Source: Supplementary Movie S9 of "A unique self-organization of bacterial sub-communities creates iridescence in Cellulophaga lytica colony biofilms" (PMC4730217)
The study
The authors examine colonies of the marine bacterium Cellulophaga lytica, some of which show bright, angle-dependent colours (iridescence). They compare strains and growth media that do or do not give iridescence, using optical and electron microscopy, spectrophotometry, image analysis and physical modelling.

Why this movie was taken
It is one of a set of movies of living colonies across strains and media. Here strain CECT 8139 was grown on salted nutrient agar (sNA), a medium on which its colonies are not iridescent, used as a negative control. A small cube of agar carrying the colony was cut, inverted on a coverslip and filmed by time-lapse phase contrast with a 100x oil objective. Single grey-scale panel; no fluorescent marker. Stated timing: one picture every 3 s for 30 s, but the file has 32 frames, so the real time per frame is unsure. No printed clock or scale bar. The movie number comes from the caption and file order.

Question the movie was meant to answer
How are the cells arranged in this colony, and what movement, if any, do they show?

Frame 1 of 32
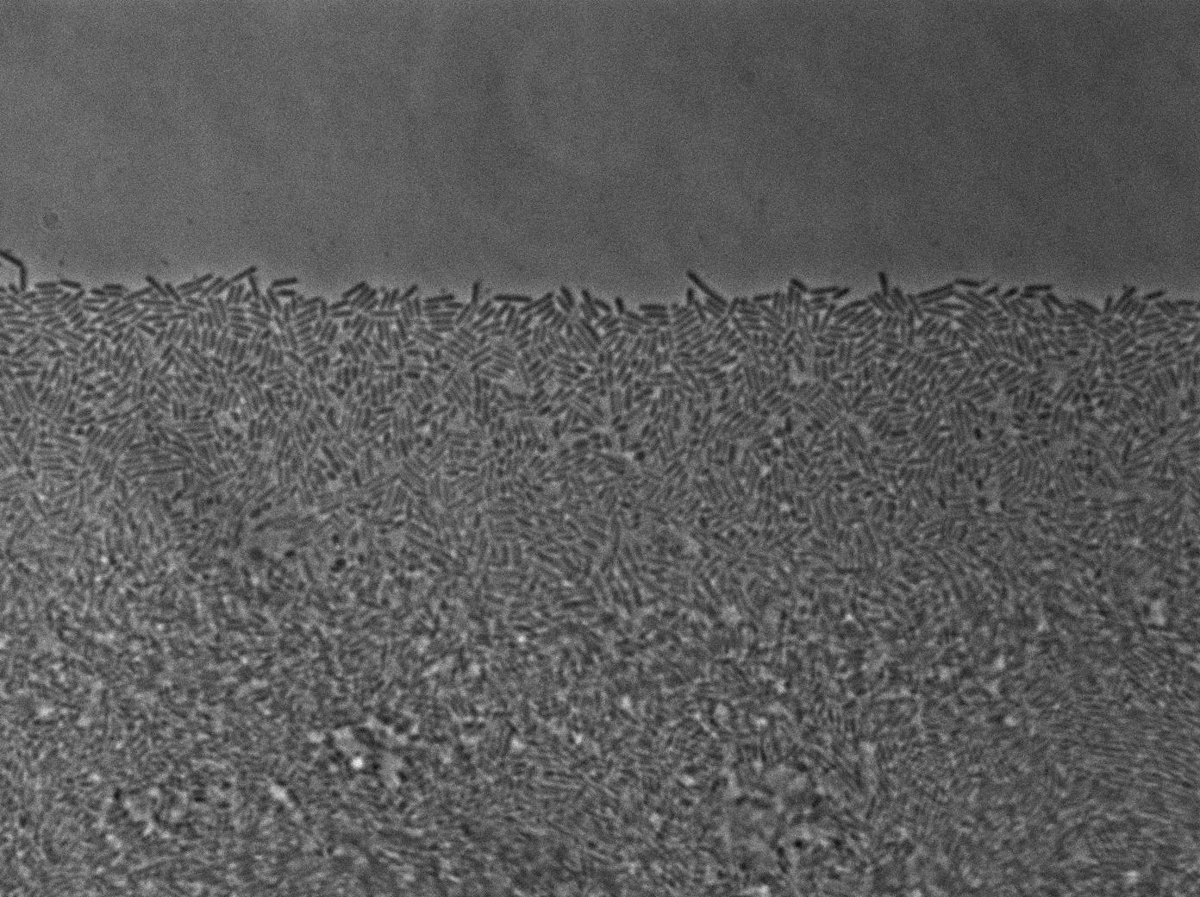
Cellulophaga lytica, a rod-shaped marine Bacteroidetes bacterium, is packed here at the margin of a living colony on salted nutrient agar, where it shows no iridescence. Related gliding bacteria have no flagella or pili for this movement; they crawl by carrying surface adhesins along the cell body with a motor linked to the type IX secretion system, and C. lytica probably does the same. In its iridescent colonies, other work attributes the colour to rods stacked in regular, hexagonal arrays that diffract light, so this control asks whether the cells lack that order, and whether they still move.

At this moment the rods form a crowded sheet ending abruptly at cell-free agar, with only a few cells jutting beyond the front and no detached scouts. Near the edge, where single cells resolve, neighbours lie side by side in packets of a few rods, but each packet points its own way: crowding aligns cells locally without a shared direction. Farther in, the texture becomes finer and blurred, probably because cells overlap in several layers, and small dark dots may be rods standing on end. One deeper area, far along the margin from the close-up, has longer parallel streams, so disorder is not uniform. One frame cannot show motility.

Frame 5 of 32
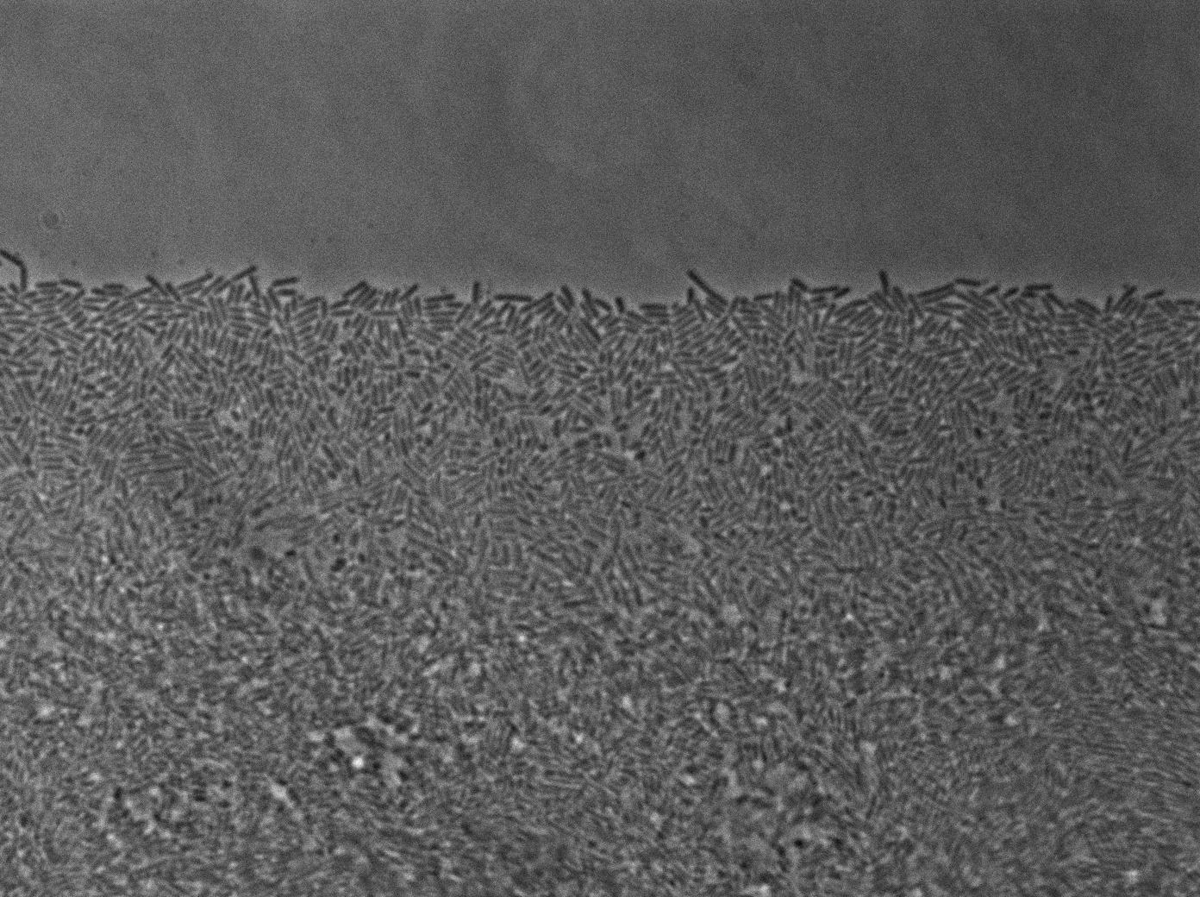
The rods at this colony margin are holding their places: no cell advances onto the bare agar and no packet streams or turns, over about 12 s at the stated interval or about 4 s if the file spans 30 s. The bent pair and the other cells jutting from the front keep their angles, and packets behind them match rod for rod. In the gliding relative Flavobacterium johnsoniae the surface adhesin travels at about 1 micrometre per second (PMC8986121), so free gliders should have moved by a cell length or more. Either the gliding machinery is idle here, or crowding, matrix or the coverslip restrains the rods. Growth would be too slow to show.

What does move is smaller than a cell. Faint specks, concentrated just ahead of the front, wander between frames without a common direction, as particles in Brownian motion would. They are probably vesicles or debris, and they suggest a thin film of liquid along the edge, so the stillness of the rods there is not simply a dry surface. Deeper in, the dark, compact cells beside the loosely packed pocket all persist.

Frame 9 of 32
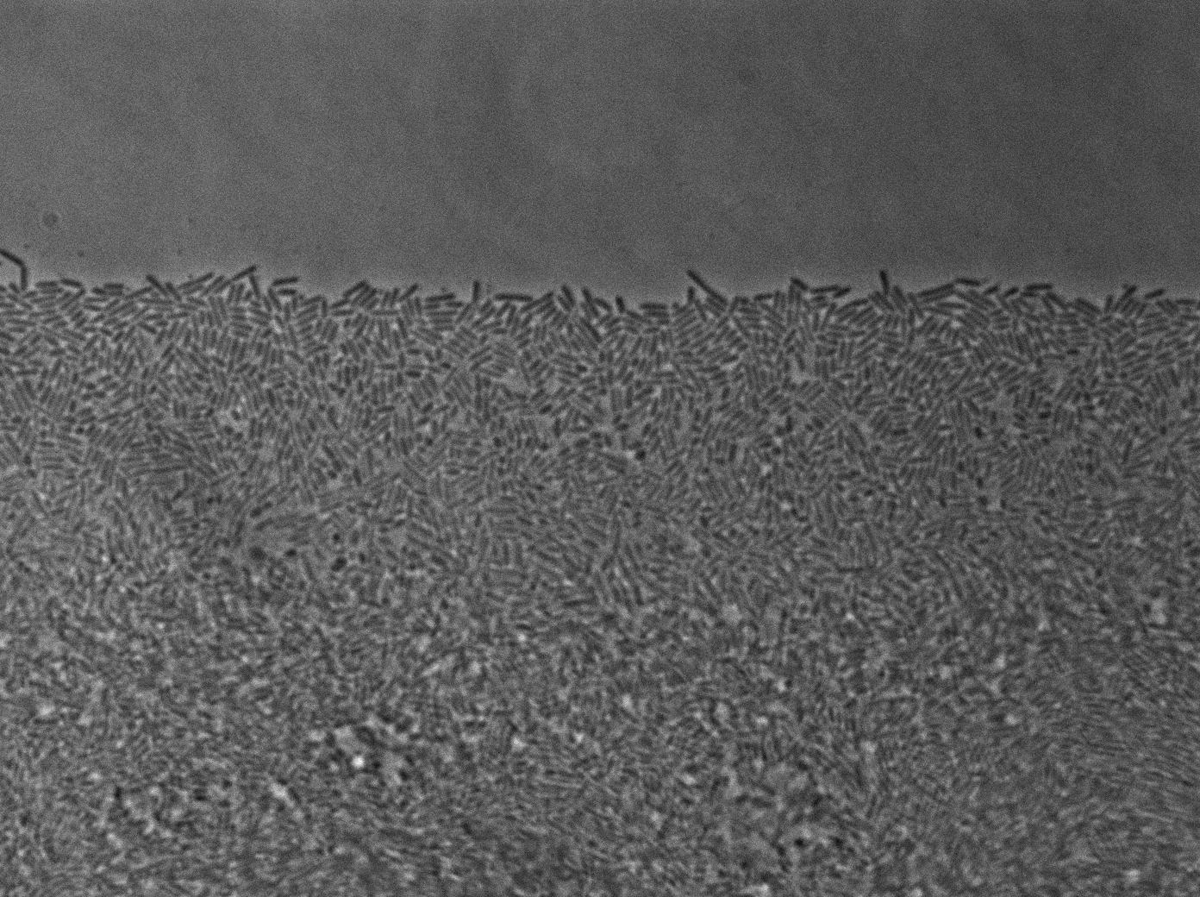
The rods stay locked in the same local arrangement over this further interval. Packets near the edge keep both their neighbours and their angles, and the margin gains no ground. The edge cells are the most telling: the bent pair and the isolated jutting rods have open agar on one side, yet none glides out or visibly pivots. Jamming by neighbours therefore cannot be the whole explanation. The fluid film does not immobilise everything either, because a speck beside the bent pair keeps wandering, by up to about half a rod length from one frame to the next. The rods next to it do not jiggle, so they are probably attached to agar, matrix or the coverslip.

The gliding motors are probably inactive on this medium: an earlier study also saw no gliding cells when this strain was plated on salted nutrient agar, and found that nutrient-rich media suppress both gliding and iridescence (PMC3531331). This movie shows the stillness but not its cause. Without visible gliding, the mismatched packets are not being re-sorted into longer-range order during this window.

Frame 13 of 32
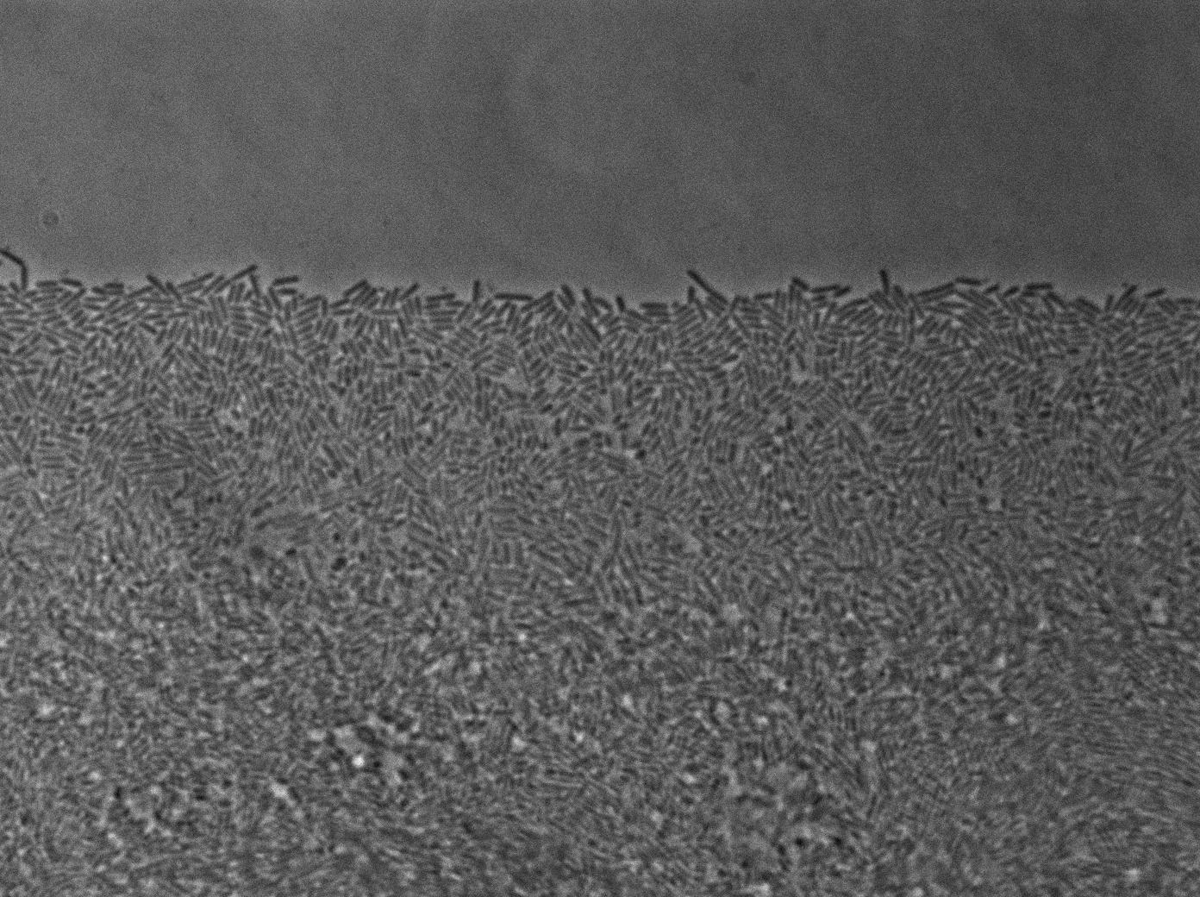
The colony still behaves as a nearly fixed mosaic: rods at the front keep their neighbours and angles, and none glides onto the bare agar. The contrast between rods and specks sharpens the point. Small particles ahead of the front go on jiggling, so thermal motion is plainly visible in the film there, whereas the projecting rods beside them do not shake. Larger bodies jiggle less, but a loosely held rod should still rock, so these cells are probably gripped by agar, surface adhesion, matrix or the coverslip. That does not tell us whether their gliding motors are off or merely stalled.

Deeper in the colony, the dark, compact cells, possibly rods on end, keep their places; slight changes in their contrast are most simply small focus changes and do not spread into flow.

Timing remains uncertain. The companion movies of this set also hold about one frame per second of their stated duration, which favours about 4 s for each four-frame interval here over 12 s. A fast glider would still have moved visibly, but slow creeping is less firmly excluded.

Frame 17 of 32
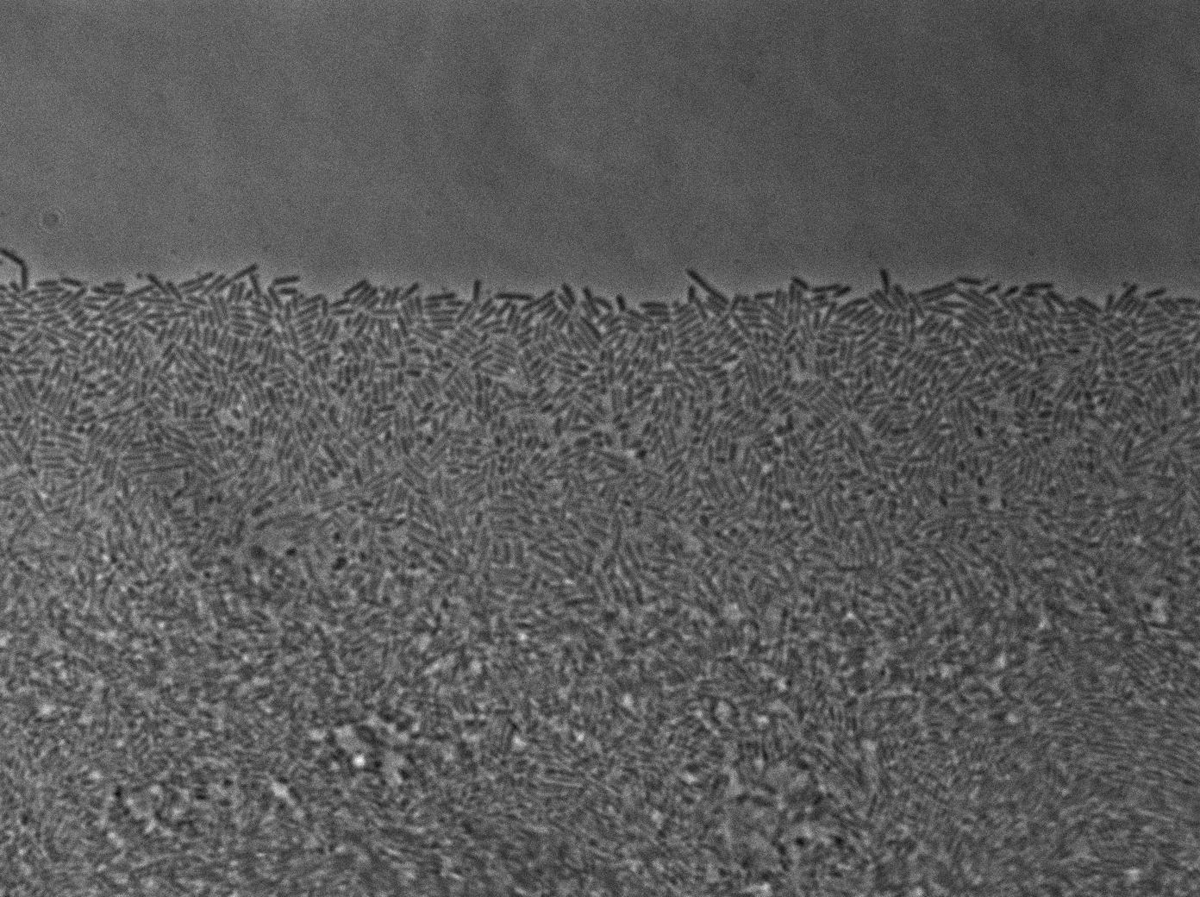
The colony shows no gliding past the movie's midpoint: the rods keep their neighbours, the margin gains no ground, and the bent pair and most other projecting cells hold their angles against open agar. It is not perfectly rigid, though. Beside the packet of longer parallel rods behind the front, and in one patch deeper in, groups of cells shift sideways by about a tenth of a rod width relative to the rest of the sheet. Neighbours stay neighbours, so this is a slight settling or tilting of a packet, not rods sliding along their own axes as gliders would. Pressure from slow drying or from the mounted agar could produce it, as could weak cell activity; the movie does not say which.

The small gaps between packets persist. Actively gliding rods would be expected to enter and reshape such spaces, so the cells are probably held by contact with neighbours, agar or matrix, or by the coverslip, whether or not their motors run. The deeper parallel streams show no obvious flow along their length either, although overlapping cells there cannot be followed individually. Alignment alone is therefore not evidence of current movement.

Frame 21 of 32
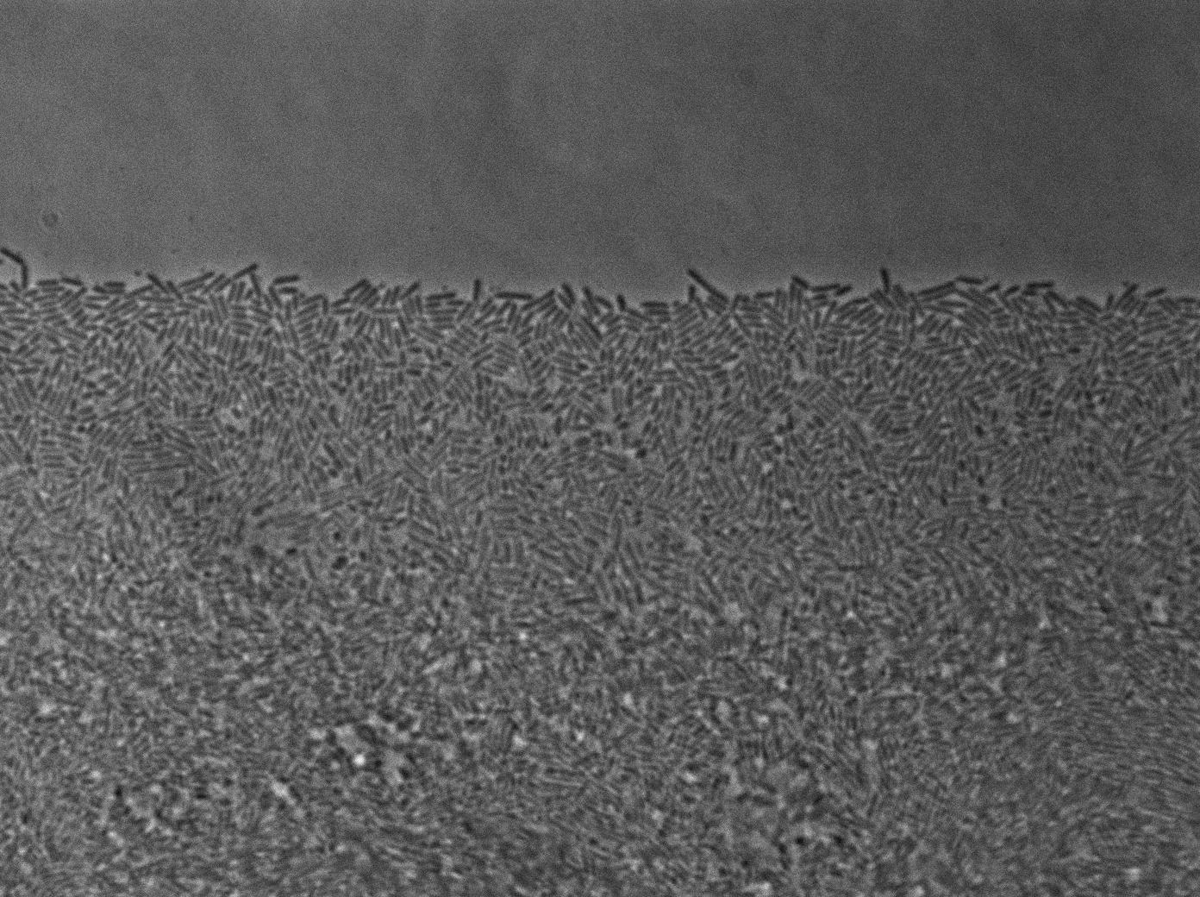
The rods remain without gliding: none has left its packet or passed a neighbour in this interval, and nearly all cells jutting onto bare agar stay in place. The slight settling next to the packet of longer parallel rods continues; the most displaced group has now moved about a quarter of a rod width since the start. Cells nearer the front and cells deeper in creep in opposite directions, as in a small local loosening or a change of height, not a stream.

Stillness by itself cannot explain the missing iridescence, because a motionless colony could still diffract light if its rods were stacked regularly. The more relevant feature is the persistent mismatch between packets: a few rods lie parallel, then the direction changes within a cell length or two. Non-iridescent regions of other C. lytica biofilms likewise contain randomly oriented cells with small aligned clusters (PMC10425352). That probably breaks up any long-range repeat, with the near-immobility preserving a pattern set earlier by growth, division or gliding. The limit is that this view resolves mainly the thin layer near the margin, so the stacking of the thicker interior remains unseen.

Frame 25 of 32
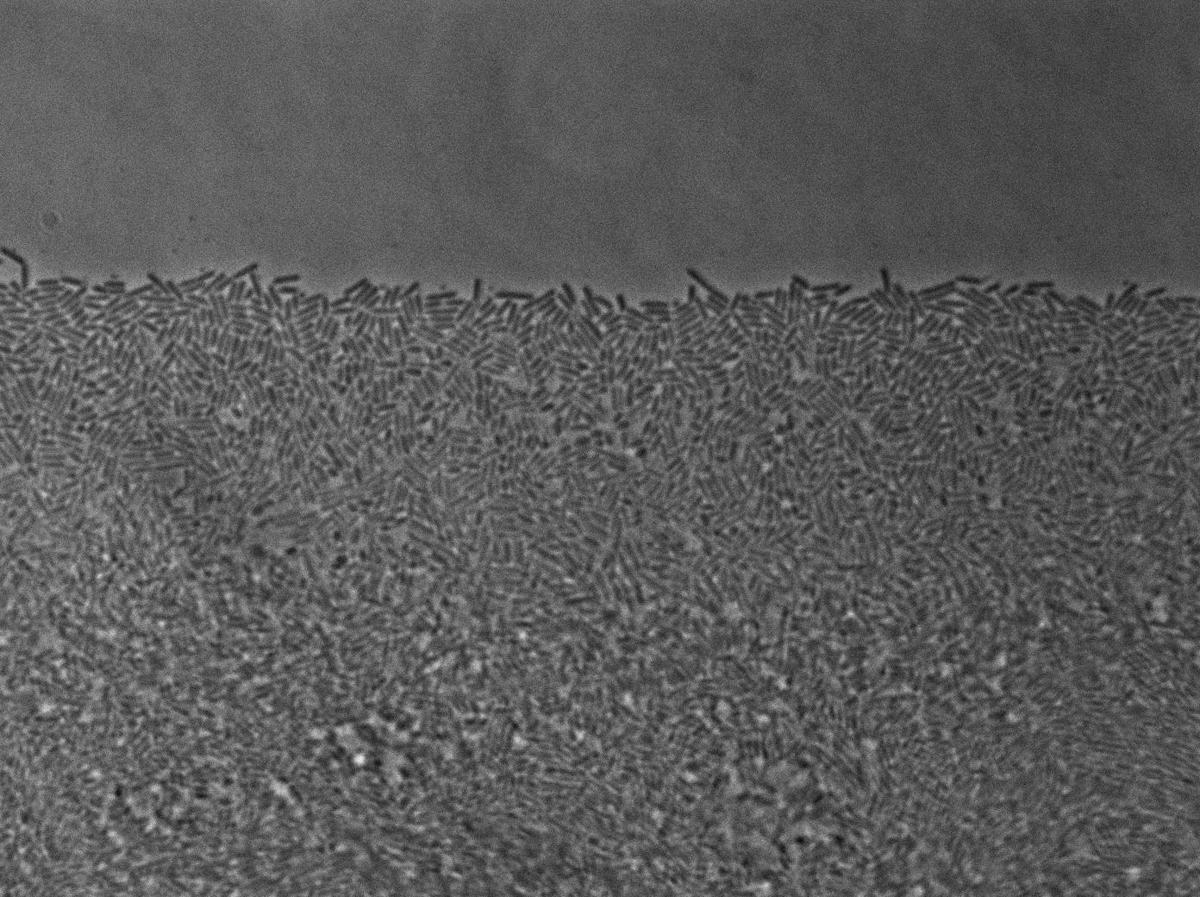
The colony stays without gliding: the rods keep their neighbours, the bent pair and most projecting cells hold their places, and no rod separates from the front. Cells at the edge and deep inside share a slow, steady displacement in one direction, whatever way each rod points, so this is most simply drift of the sample, not gliding or an advance of the colony.

The packet of longer parallel rods behind the front keeps its members, with no sliding along their shared axis, and the slight settling beside it has nearly stopped. Such small side-by-side groups could be families of sister cells: in dense sheets of non-gliding Escherichia coli, growth alone breaks the colony into microdomains of aligned cells (PMC6180060). That would give local alignment without long-range order and without any gliding, but earlier gliding could have left the same pattern. No cell visibly elongates or divides, as expected over seconds, so the movie cannot test this origin.

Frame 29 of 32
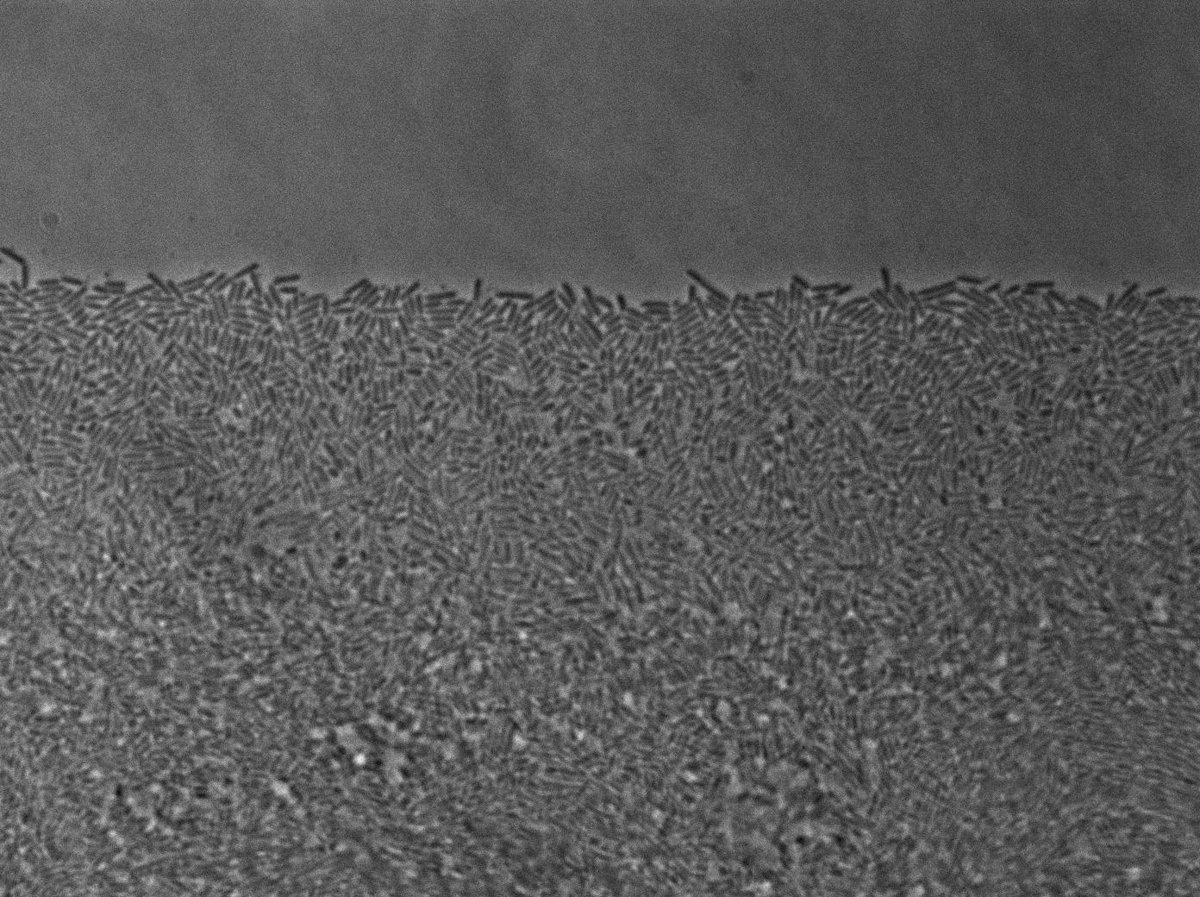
Nearly all of the colony remains still as the movie nears its end: rods at the front keep their neighbours, and the bent pair and most projecting cells neither glide nor pivot against open agar. One edge cell is an exception. A long rod, about twice the length of its neighbours and leaning out over a short upright cell, has rotated by about four degrees since the start, mostly over the second half, bringing its free end slightly back toward the margin. It does not advance, so this looks like a cell pinned near its base and slowly yielding, not a glider.

The packet of long parallel rods keeps its outline, and the settling beside it has stopped. Streaming layers would scramble the combined texture of the overlapping interior cells, and its coarser pattern persists around the loosely packed pocket. That pocket neither fills nor spreads, so bulk flow is unlikely. What holds such a pocket open is unknown; matrix, fluid or remains of dead cells are possible.

So far the visible answer is local side-by-side packing with mismatched directions and no detectable gliding. Whether the motors are off or merely stalled remains unresolved.

